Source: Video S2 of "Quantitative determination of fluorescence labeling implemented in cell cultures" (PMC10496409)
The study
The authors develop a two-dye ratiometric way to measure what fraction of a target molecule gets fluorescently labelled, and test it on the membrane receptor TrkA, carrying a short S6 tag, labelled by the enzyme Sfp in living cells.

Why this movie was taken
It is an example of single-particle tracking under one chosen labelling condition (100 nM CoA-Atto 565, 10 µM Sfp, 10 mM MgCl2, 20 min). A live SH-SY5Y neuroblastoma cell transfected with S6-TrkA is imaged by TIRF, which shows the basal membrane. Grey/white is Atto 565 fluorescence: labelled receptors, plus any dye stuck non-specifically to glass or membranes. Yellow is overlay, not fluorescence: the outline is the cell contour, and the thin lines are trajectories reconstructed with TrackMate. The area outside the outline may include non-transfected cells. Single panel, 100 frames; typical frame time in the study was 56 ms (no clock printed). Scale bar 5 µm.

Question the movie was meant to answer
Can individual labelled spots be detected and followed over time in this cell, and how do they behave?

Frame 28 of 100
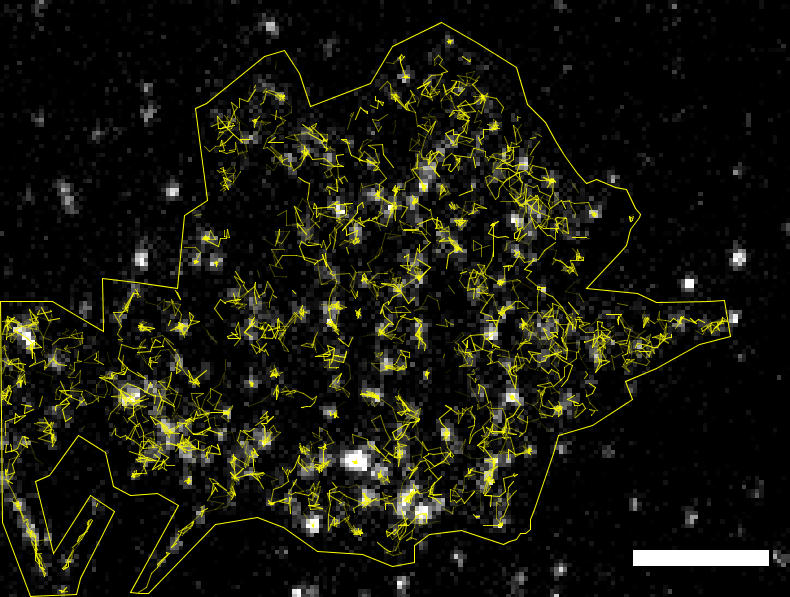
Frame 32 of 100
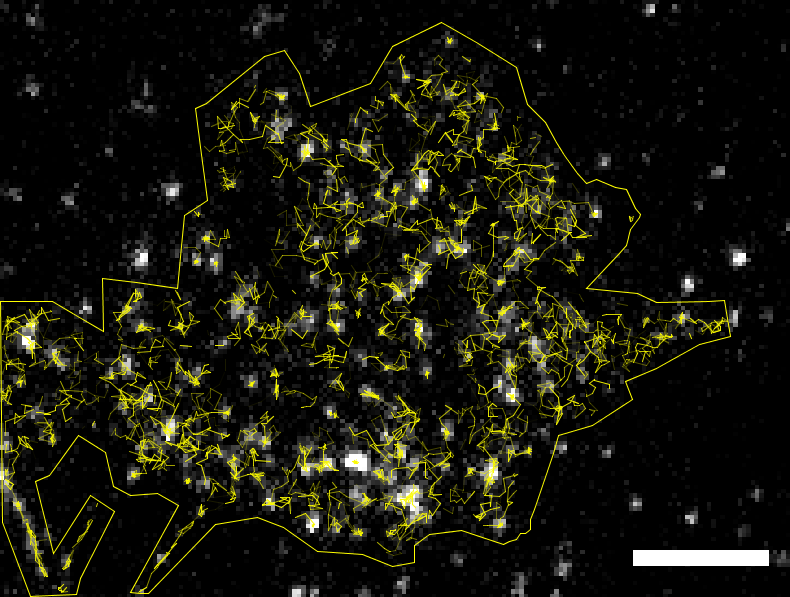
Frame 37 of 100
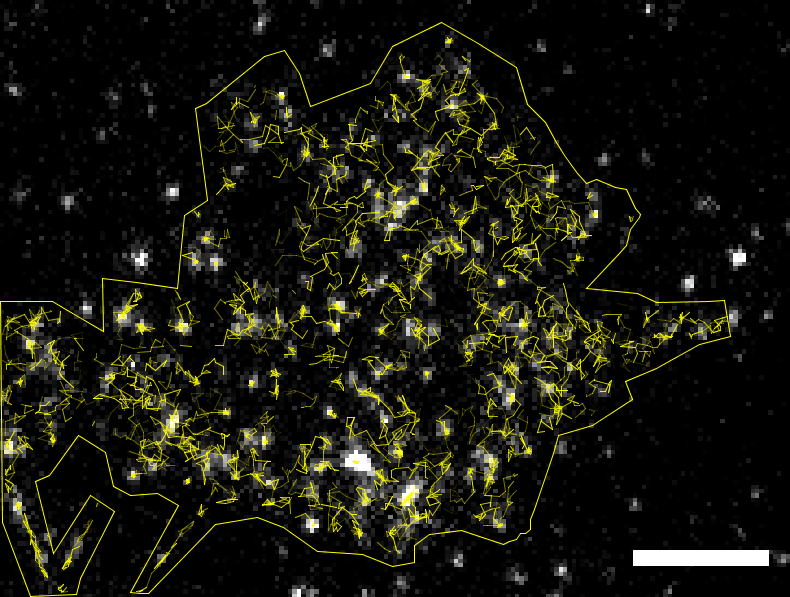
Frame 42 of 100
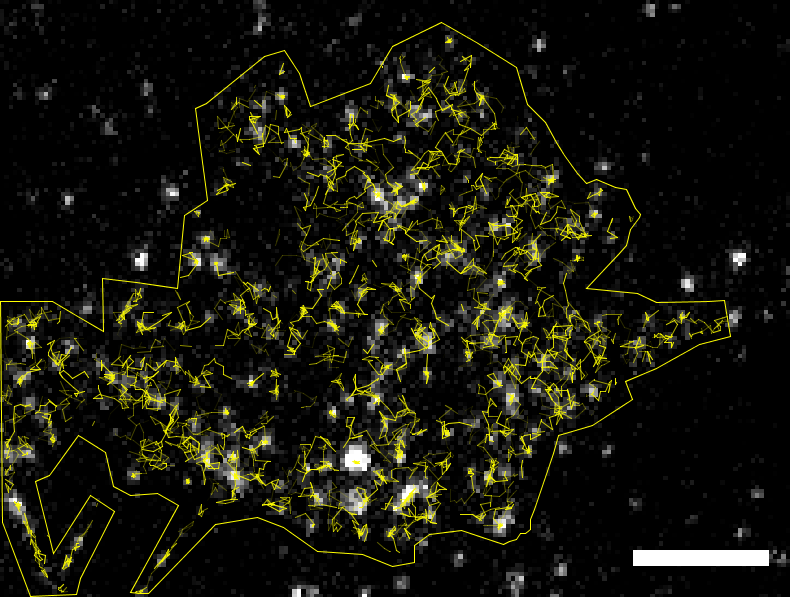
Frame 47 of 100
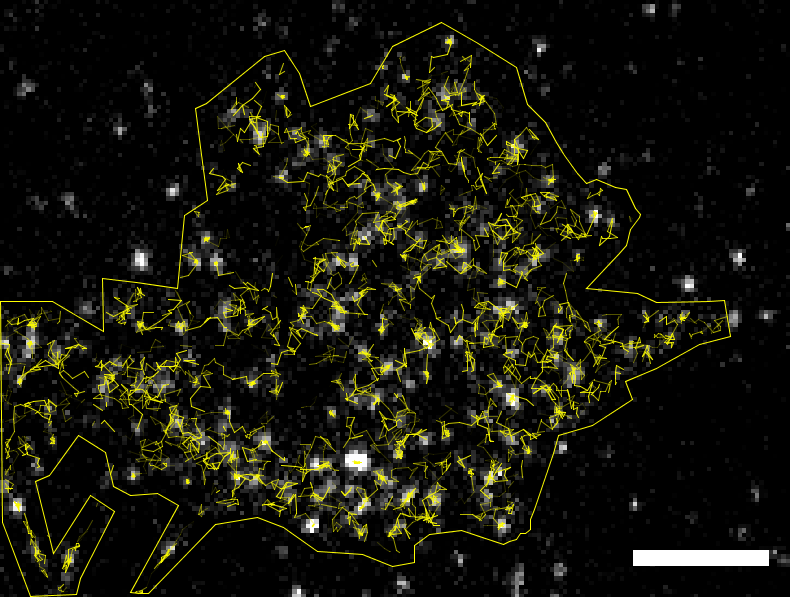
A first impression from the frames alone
One mid-cell area keeps gathering labelled molecules, and late trails join it to a neighbouring held site along a curved path. Seen: light collects in about the same mid-cell place around frames 26-29, 57-59, 65-71, 77-88 and again at 97. The notes treated these as separate encounters and dropped the idea of a lasting elongated region when the strip dimmed at frame 89. From about frame 77 to 97, trails run diagonally from this area toward another repeatedly held site, outlining a bent path roughly 2 µm long by eye. Established: cortical actin and endocytic structures can slow or corral receptors. Inference: a lasting structure may slow or channel successive TrkA molecules, so the site outlives each gathering. Chance alignment, crowding and wrong links could draw the same path.

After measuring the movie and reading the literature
One occupied spot, but no lasting receptor path
In this one cell, the place that seemed to keep gathering receptors is occupied in most frames rather than emptied and refilled, and the curved path beside it is drawn by several separate molecules, with no evidence of a lasting track in the membrane.

The tests that would identify a structure, co-imaging of actin, clathrin or the basal membrane, cannot be run on these files. What can be asked is whether one site in one cell behaves as a lasting gathering place joined to a neighbour. I used Video S1, the same recording without yellow lines.

The place is real, but it does not empty and refill. It is occupied in 85 of 100 frames with no gap over 3. The named episodes are brightenings on top of that, and the brightest point moves over about 1.1 µm, so some are neighbours passing. Four bright excursions are ordinary: 22 of 69 persistent spots in the cell have as many. A simulation of free diffusers gives fewer (P=0.025), but the average spot in the cell exceeds it too.

One result went against my first reading of a single fixed spot. In frames without a close neighbour, the site scatters and shifts more than any of the other highly occupied in-cell spots compared, moving about 0.2 µm and brightening in the second half. A second slow molecule beside the first, or a trap that holds successive receptors, would both do this. I cannot separate them; exchange itself was not seen.

The late path is a composite. A narrow streak at frames 76-90 resolves into the site and a second molecule near (80,82), detected almost only in frames 76-93. The second leg is largely another object that first appears beside the path at frame 86 and reaches the held site (88,84) at frame 90; a later track fills the gap. Identities are inferred from localisations and displayed links, and crowding could hide an exchange.

A lasting channel predicts aligned steps and a line that returns. 23% of random corridors are at least as aligned. The line is mostly absent before frame 50 and weak at 51-60, whereas a permanent process scores in 94% of frames; of four positions tried, that one gave a strong control. The streak ranks seventh or second in its cell, depending on window, and simulations reach its score in 37.5% or 7.5% of movies. Its strength and narrowness together are rare, 0.025 per simulated movie. That test was made after the fact and includes the bright site, but it leaves a brief linear corral possible.

The paper does not discuss the site. Mobile and confined TrkA is already reported in PMC8708879. Nothing new is established; a small trap remains untested.

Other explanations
1. Small trap or endocytic site holding successive receptors at (77,75): about 35% (alternative (b) above). For: occupied 85/100 frames, largest position shift and scatter of the compared spots, brightening in the second half. Against: excursion count ordinary, 22 of 69 as many; exchange of molecules not seen directly. Not tested and not testable here: clathrin, actin or identity of molecules.
2. Transient linear structure of about 1 s (f76-93): about 10%. For: narrow streak, rare in simulation, weak line of similar direction at f53-55. Against: two separate localised knots explain it, alignment not unusual.
3. Lasting structure channelling receptors along the bent path: about 3%. Against: checks.
4. One unchanging adsorbed dye plus passers: about 20% (part of (a)). For: non-specific spots are about 0.3-0.4 per µm2 in this condition. Against: shift and scatter, though undetected close neighbours could pull the position.
5. Drift, saturation or scaling: under 2%.
Rivals 1 and 2 can both hold, so figures do not sum to 100.

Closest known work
Nearest opened: PMC8708879. Single-molecule tracking of TrkA on human iPSC-derived neurons: Brownian and confined motion, slow, medium and fast fractions; it cites earlier work on mobile and immobile TrkA phases. Same: TrkA both held and moving. Differs: cell type and label; no recurrent site or path in the passages read. What is left as new: nothing established.
PMC10170156 (opened, keyword search gave no match; abstract): unliganded EGFR transiently confined in nanodomains; different receptor.
PMC4648588 (abstract only): EGFR alternates free, confined and immobile, and aggregates in clathrin-coated pits; closest for a trap.
PMC7426934 (abstract only): S6-TrkA labelling.

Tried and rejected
Overlay pixels as data: replaced by Video S1. First simulation too dim, discarded. Line ranking against 40 density-matched simulations and 30 mixed-mobility ones. Four process positions tried as positive control: one strong (94%), one 38%, two failed (1%, 0%). Step alignment. Excursions. My first reading, a single nearly immobile spot, was weakened by the position test and is no longer claimed. Simulations miss some variance and brightness skew, so P values are approximate. Actin, clathrin and membrane co-imaging cannot be done from these files.

